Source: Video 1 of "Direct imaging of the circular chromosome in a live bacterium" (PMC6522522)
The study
The authors widen live Escherichia coli cells so that a single chromosome has room to spread out and be imaged, and study its shape, internal structure and dynamics. Cells are grown under an agarose pad with A22, a drug that inhibits the MreB cytoskeleton, so they become wider. A temperature-sensitive dnaC2 allele at 40 °C stops new rounds of DNA replication, so most cells keep one chromosome. Imaging is usually after 2.5–3 h.

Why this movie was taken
It is the time-lapse part of the study, following individual chromosomes in live cells by structured illumination microscopy (2D-SIM). Grey is HU-mYPet, a DNA-binding protein label used to show local DNA density. Red marks Ori1, a site next to the replication origin (LacI-mCherry); blue marks Ter3, near the replication terminus (TetR-mCerulean). Two chromosomes are in view, one above the other; cell outlines are not drawn. Frames are 30 s apart, and the printed clock runs from 0.0 to 5.0 min. No scale bar is shown.

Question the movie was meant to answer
How, if at all, do the chromosome's shape and DNA distribution change over minutes in a live cell?

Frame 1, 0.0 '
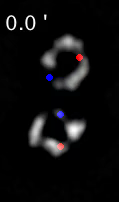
Each ring is a single E. coli chromosome, a closed DNA circle of about 4.6 Mb whose two arms run from the replication origin to the terminus. In a normal narrow rod, confinement, supercoiling, nucleoid-associated proteins such as HU and the MukBEF condensin fold it into a compact nucleoid. Here A22 has disabled MreB and widened the cell, relieving that squeeze. At 40 °C the DnaC2 helicase loader fails, so no new forks start at the origin. The experiment asks whether the opened chromosome holds a fixed fold or keeps redistributing its DNA over minutes.

At the start both chromosomes are open around a DNA-poor centre, and each carries one Ori1 and one Ter3 focus on roughly opposite sides, as expected for a single unreplicated copy. HU-mYPet shows that DNA is unevenly packed along the arms. The upper chromosome is a C of thick segments joined by thinner ones, with Ori1 beside a thin stretch. The lower one is gathered into three dense domains, one especially bright, with Ori1 in another. Ter3 lies in the upper ring's gap and on a faint strand in the lower one. Since the molecule is circular, these gaps are probably DNA too extended to detect rather than breaks, and the terminus seems the least condensed region.

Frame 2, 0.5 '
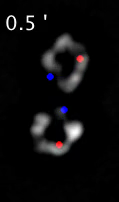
Within 30 s both chromosomes have shifted DNA between neighbouring stretches while keeping their ring-like layout, so the dense domains are not rigid blocks. In the lower chromosome, the compact domain carrying Ori1 has loosened into a longer, dimmer arc that now joins the brightest domain more continuously, and the straight segment on the other arm has gathered into two lobes. The brightest domain stays condensed. In the upper chromosome, the stretch between the top segment and Ori1 has thinned, and DNA on both sides of the terminus gap has moved, narrowing it.

Both Ori1 foci and the upper Ter3 shift only slightly, but the lower Ter3 swings outward nearly three times as far as its Ori1, by about a sixth of the distance between them; Ter3 remains in sparse DNA in both. This is too fast for growth or replication; more likely, supercoils and loops are relaxing and re-forming through thermal motion, transcription and perhaps MukBEF activity, which the frames cannot separate. Each frame seems scaled to its own brightest DNA, so only relative packing can be read and bleaching cannot be judged; tilting out of focus could contribute.

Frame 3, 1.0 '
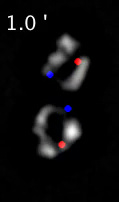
Both chromosomes keep repacking, and the changes now look reversible. In the lower one, the two lobes that had formed on the arm opposite the brightest domain have spread back into a continuous arc, which thins into a faint strand reaching Ter3. Meanwhile the loosened arc near Ori1 has drawn up into a compact domain to one side, leaving Ori1 on thin DNA between it and the brightest domain. The origin is therefore not tied to a condensed domain; the DNA around it changes packing while the locus hardly moves.

In the upper chromosome, the stretch between the top segment and Ori1 has faded below detection as DNA gathers at the top, while the Ori1 arm has become more uniform and the central space has narrowed. Extension or out-of-focus DNA is likelier than a break. Sparse DNA is thus not special to the terminus, as I earlier suggested. Loops and supercoils probably exchange DNA locally, but the brightest domain persists, so some folds last longer than others.

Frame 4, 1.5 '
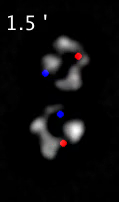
The upper chromosome has regained visible DNA where it seemed interrupted, so the earlier gap was extended or out-of-focus DNA rather than a break. A faint bridge again links the top segment to the Ori1 region, while DNA thins on the other arm, between the top segment and a compact domain now formed beside Ter3. The previously uniform Ori1 arm has divided into a small dim lobe at Ori1, a narrow neck and a bent segment reaching toward the terminus. Dense domains thus form and dissolve at changing places, and the terminus can border condensed DNA.

In the lower chromosome, the arc opposite the brightest domain has drawn into a lobe, leaving faint DNA toward Ter3, and the domain near Ori1 has spread along the arm. Ter3 moved inward about five times as far as Ori1, back to roughly the position it held at the start, so it seems to wander within a range; its sparse surroundings may restrain it less. The brightest domain persists, perhaps held by longer-lived supercoiled or protein-bridged loops.

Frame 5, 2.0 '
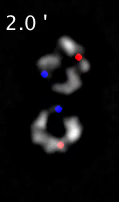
The lower chromosome has evened out along much of its circle, as though several local folds relaxed together. Even its brightest domain, compact until now, has stretched into an arc toward the terminus, though its core stays dense. My long-lived fold is therefore persistent but deformable. The lobes on the other arm have merged into a thick band that continues through Ori1 to the brightest domain. Ori1 has shifted little yet now lies within denser DNA, again showing that packing around the origin changes without large movement of the locus. Ter3 has swung back outward on a faint strand, so its inward excursion looks like fluctuation rather than directed transport.

The upper chromosome does not change in step: its top segment has condensed, the lobe beside Ori1 has become more separate, and the domain near Ter3 has spread and dimmed. These opposite local changes argue against uniform bleaching or a shared focus shift, and fit loops and supercoils probably rearranging independently within each chromosome.

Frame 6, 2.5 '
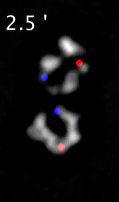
The lower chromosome's longest-lived dense domain has now largely unfolded. Its DNA has spread along the arm into a band of more even density that reaches Ter3, leaving only a modest concentration nearer Ori1. That fold, already present at the start, therefore lasted at least two minutes but was not permanent. Ter3 has barely moved, but its visible connection has switched arms: the faint strand on the opposite side has dropped below detection as the new band arrived. DNA thus seems to be passed along the contour while the locus stays put. The opposite arm has pushed out a dim side lobe, perhaps a bundle of supercoiled loops, and stays continuous through Ori1.

The upper chromosome goes the other way, toward more separate domains. The domain beside Ter3 has compacted, while the top segment gathers a larger share of the DNA without packing tighter relative to the rest; it looks brighter mainly because the lower domain no longer sets the display maximum. The bent segment has split off a faint piece toward the terminus, and Ori1 has moved toward its small lobe as the bridge above it faded. Opposite trends in neighbouring chromosomes again suggest local, unsynchronised refolding, probably by supercoil diffusion and turnover of protein-bridged loops.

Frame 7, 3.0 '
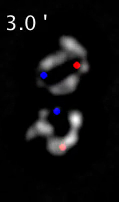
The two chromosomes have swapped trends, so neither unfolding nor compaction is a lasting direction. In the lower one, the even band that had reached Ter3 has drawn back within 30 s into a very dense domain partway along that arm, with a second concentration nearer Ori1. Ter3 is left almost where it was, with scarcely detectable DNA on either side, so condensing this arm did not pull the locus along; the extended DNA between them probably has enough slack. The opposite arm has split into a small knob, a compact domain and a longer side projection. Because the projection has persisted and sharpened, a branched bundle of supercoiled loops looks more plausible, though still a guess.

In the upper chromosome, the separate domains have stretched and rejoined: the top segment and the one near Ter3 now meet, a bridge to the Ori1 lobe has returned, and the bent segment has merged with its faint piece. Its earlier separation was therefore a reversible fluctuation.

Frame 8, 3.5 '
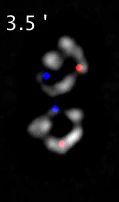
In the lower chromosome, packing along one arm has shifted toward the origin. The very dense domain on the Ter3 side has dimmed and now joins the rest through a thin neck, while the stretch nearer Ori1 has become the brightest and runs continuously through Ori1. DNA probably passed along the contour as loops or supercoils relaxed on one side and gathered on the other, though local HU rebinding could add to the contrast. On the opposite arm, the knob, compact domain and side projection have merged into one broad domain, with a faint strand again reaching Ter3. The projection was therefore short-lived, which weakens my reading of it as a stable branch.

In the upper chromosome, the domain near Ter3 has rounded up and nearly separated from the top segment, which now extends a tail to the Ori1 lobe. The bent segment's DNA has concentrated partway along, leaving a dim, stretched tail toward the terminus. Every marked locus moves by no more than about a tenth of the Ori1-Ter3 distance, so this refolding rearranges the DNA between the loci while Ori1 and Ter3 stay on opposite sides of each ring.

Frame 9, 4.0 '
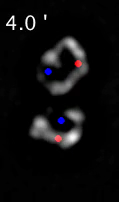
The lower chromosome's terminus has made a second inward excursion, larger than that at 1.5 min and roughly halving its distance to Ori1 in 30 s. Ter3 now sits in the apparently empty centre, and only a faint patch remains near the strand that carried it. Because the locus is part of the molecule, some DNA must lead to it too thinly for HU-mYPet to show, either across the centre or above or below the imaged plane. The lower chromosome's share of the combined HU signal also drops from 54% to 50%, so some DNA may have left focus. The earlier excursion reversed, so slack, extended DNA fluctuating is likelier than directed pulling, though 30 s sampling cannot exclude a brief active push. Ori1 moves about half as far, and DNA beside it has gathered into a compact domain, leaving the origin on a dimmer band that broadly rejoins the opposite, now two-lobed, domain.

The upper chromosome has relinked into an almost closed ring: bands rejoin the top segment to the domain near Ter3 and the bent segment to Ori1. Their near-separation was again reversible, probably as local loops and supercoils relaxed.

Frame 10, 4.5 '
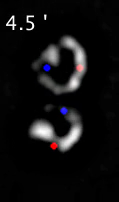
The lower chromosome's terminus has swung back out, so its second inward excursion also reversed within 30 s, which favours slack DNA fluctuating over sustained pulling. Ori1 moved outward the opposite way, and the Ori1-Ter3 distance roughly doubled. Ter3 now caps a dim arc that grades continuously into dense DNA, as the two domains on that arm have merged. On the other arm, the two lobes have condensed into one very dense domain. The band between the arms has thinned to a neck, with Ori1 at its outer edge, so DNA probably drained from around the origin into both flanks, leaving the locus on a sparse loop.

The upper chromosome shows the reverse around its origin: the top segment now runs through Ori1 as a thick band to a new dense spot just beyond, while the rest of the bent segment dims toward the terminus. Its nearly closed ring has reopened between the top segment and the domain near Ter3. Origin packing thus varies independently in each chromosome, probably through local loop and supercoil exchange.

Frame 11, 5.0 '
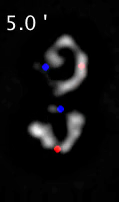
Both chromosomes are still refolding at the last time point. In the lower one, the very dense domain has stretched back toward Ori1, leaving a smaller bright core and a second lobe beside the locus. On the other arm, density has shifted from near the origin toward the terminus, filling the formerly dim stretch with a blunt lobe. The dim arc that Ter3 capped is gone, and Ter3 now touches only a faint patch on its other side, although both loci moved little. Undetected, extended DNA presumably still links them to the dense arms.

In the upper chromosome, the top segment has rejoined the domain near Ter3, which hooks into the centre, while the dense spot beyond Ori1 has spread into an even band and its tail toward Ter3 has thinned.

Over five minutes, then, the ring-like layout lasts, with Ori1 and Ter3 usually on opposite sides, but individual dense domains do not, consistent with loops and supercoils continually exchanging DNA locally. What drives this remains untested here.

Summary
Each cell holds one circular *E. coli* chromosome, opened out because A22 widened the cell and kept single because DnaC2 fails at 40 °C. Local loops, supercoils and bound proteins probably set how tightly each stretch is packed, while DNA continuity keeps the ring together. At 0.0 min both chromosomes surrounded a DNA-poor centre, with Ori1 and Ter3 roughly opposite. The lower chromosome kept one very dense domain through 1.5 min, stretched it at 2.0 and largely dispersed it by 2.5. DNA condensed again on that arm at 3.0, then shifted along it. Its Ter3 swung inward at 1.5 min, only back to its starting position, and much farther at 4.0, each time reversing by the next frame. The upper chromosome divided into separate domains by 2.5 min, formed a nearly closed ring at 4.0, reopened at 4.5 and rejoined by 5.0. From 2.5 min the two chromosomes often changed in opposite directions. No lasting trend toward compaction or expansion appeared.

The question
The movie clearly shows that both chromosomes change shape and redistribute DNA within 30 s, while keeping an overall ring-like arrangement. In the lower chromosome, 1.5 versus 2.5 min shows a dense domain becoming an even band, and 3.0 min shows density returning. In the upper, 2.5, 4.0 and 4.5 min show domains separating, rejoining and separating again. The answer is only partial on "how": two chromosomes cannot give typical rates, the mechanism is not perturbed, and faster steps fall between frames. HU-mYPet reports DNA density indirectly, each frame seems scaled to its own brightest DNA, and tilting or movement out of focus could explain some faint gaps and part of the local dimming, though a shift shared by both chromosomes would not give their opposite changes.

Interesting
First, Ter3 lay in sparse DNA throughout, as expected if MatP keeps MukBEF off the terminus: in similarly widened cells MukB overlapped Ter in about 4% of cells but Ori in 93% (PMC10020239). Sparse DNA did not simply mean a looser locus, since Ter3 moved more than Ori1 in the lower chromosome but less in the upper. Elsewhere, unpaired Ter loci were as mobile as origin-proximal ones (PMC7394560). I am sure of the sparse packing here, not of its cause. Faster 3D tracking of several loci, with and without MatP, would test it.

Second, Ori1 lay in both dense and sparse DNA (lower chromosome, 2.5 and 4.5 min), but more often in a stretch less dense than most of its ring. The study's proximity maps of these same chromosomes keep one boundary near the middle of the map in every frame while others come and go. That persistent boundary is probably at the origin, so domains may be transient while some of their borders are fixed. More labelled loci and an independent DNA dye would test this; MukBEF depletion, transcription inhibition or gyrase inhibition would probe what moves the domains.

Third, the centre stayed largely DNA-poor even though Ter3 projected into it in the lower chromosome (4.0 min) and a dense hook did in the upper (5.0 min). Ribosomes or other crowders might exclude DNA weakly; this is a guess. Imaging labelled ribosomes in 3D, then dispersing polysomes, would test it.

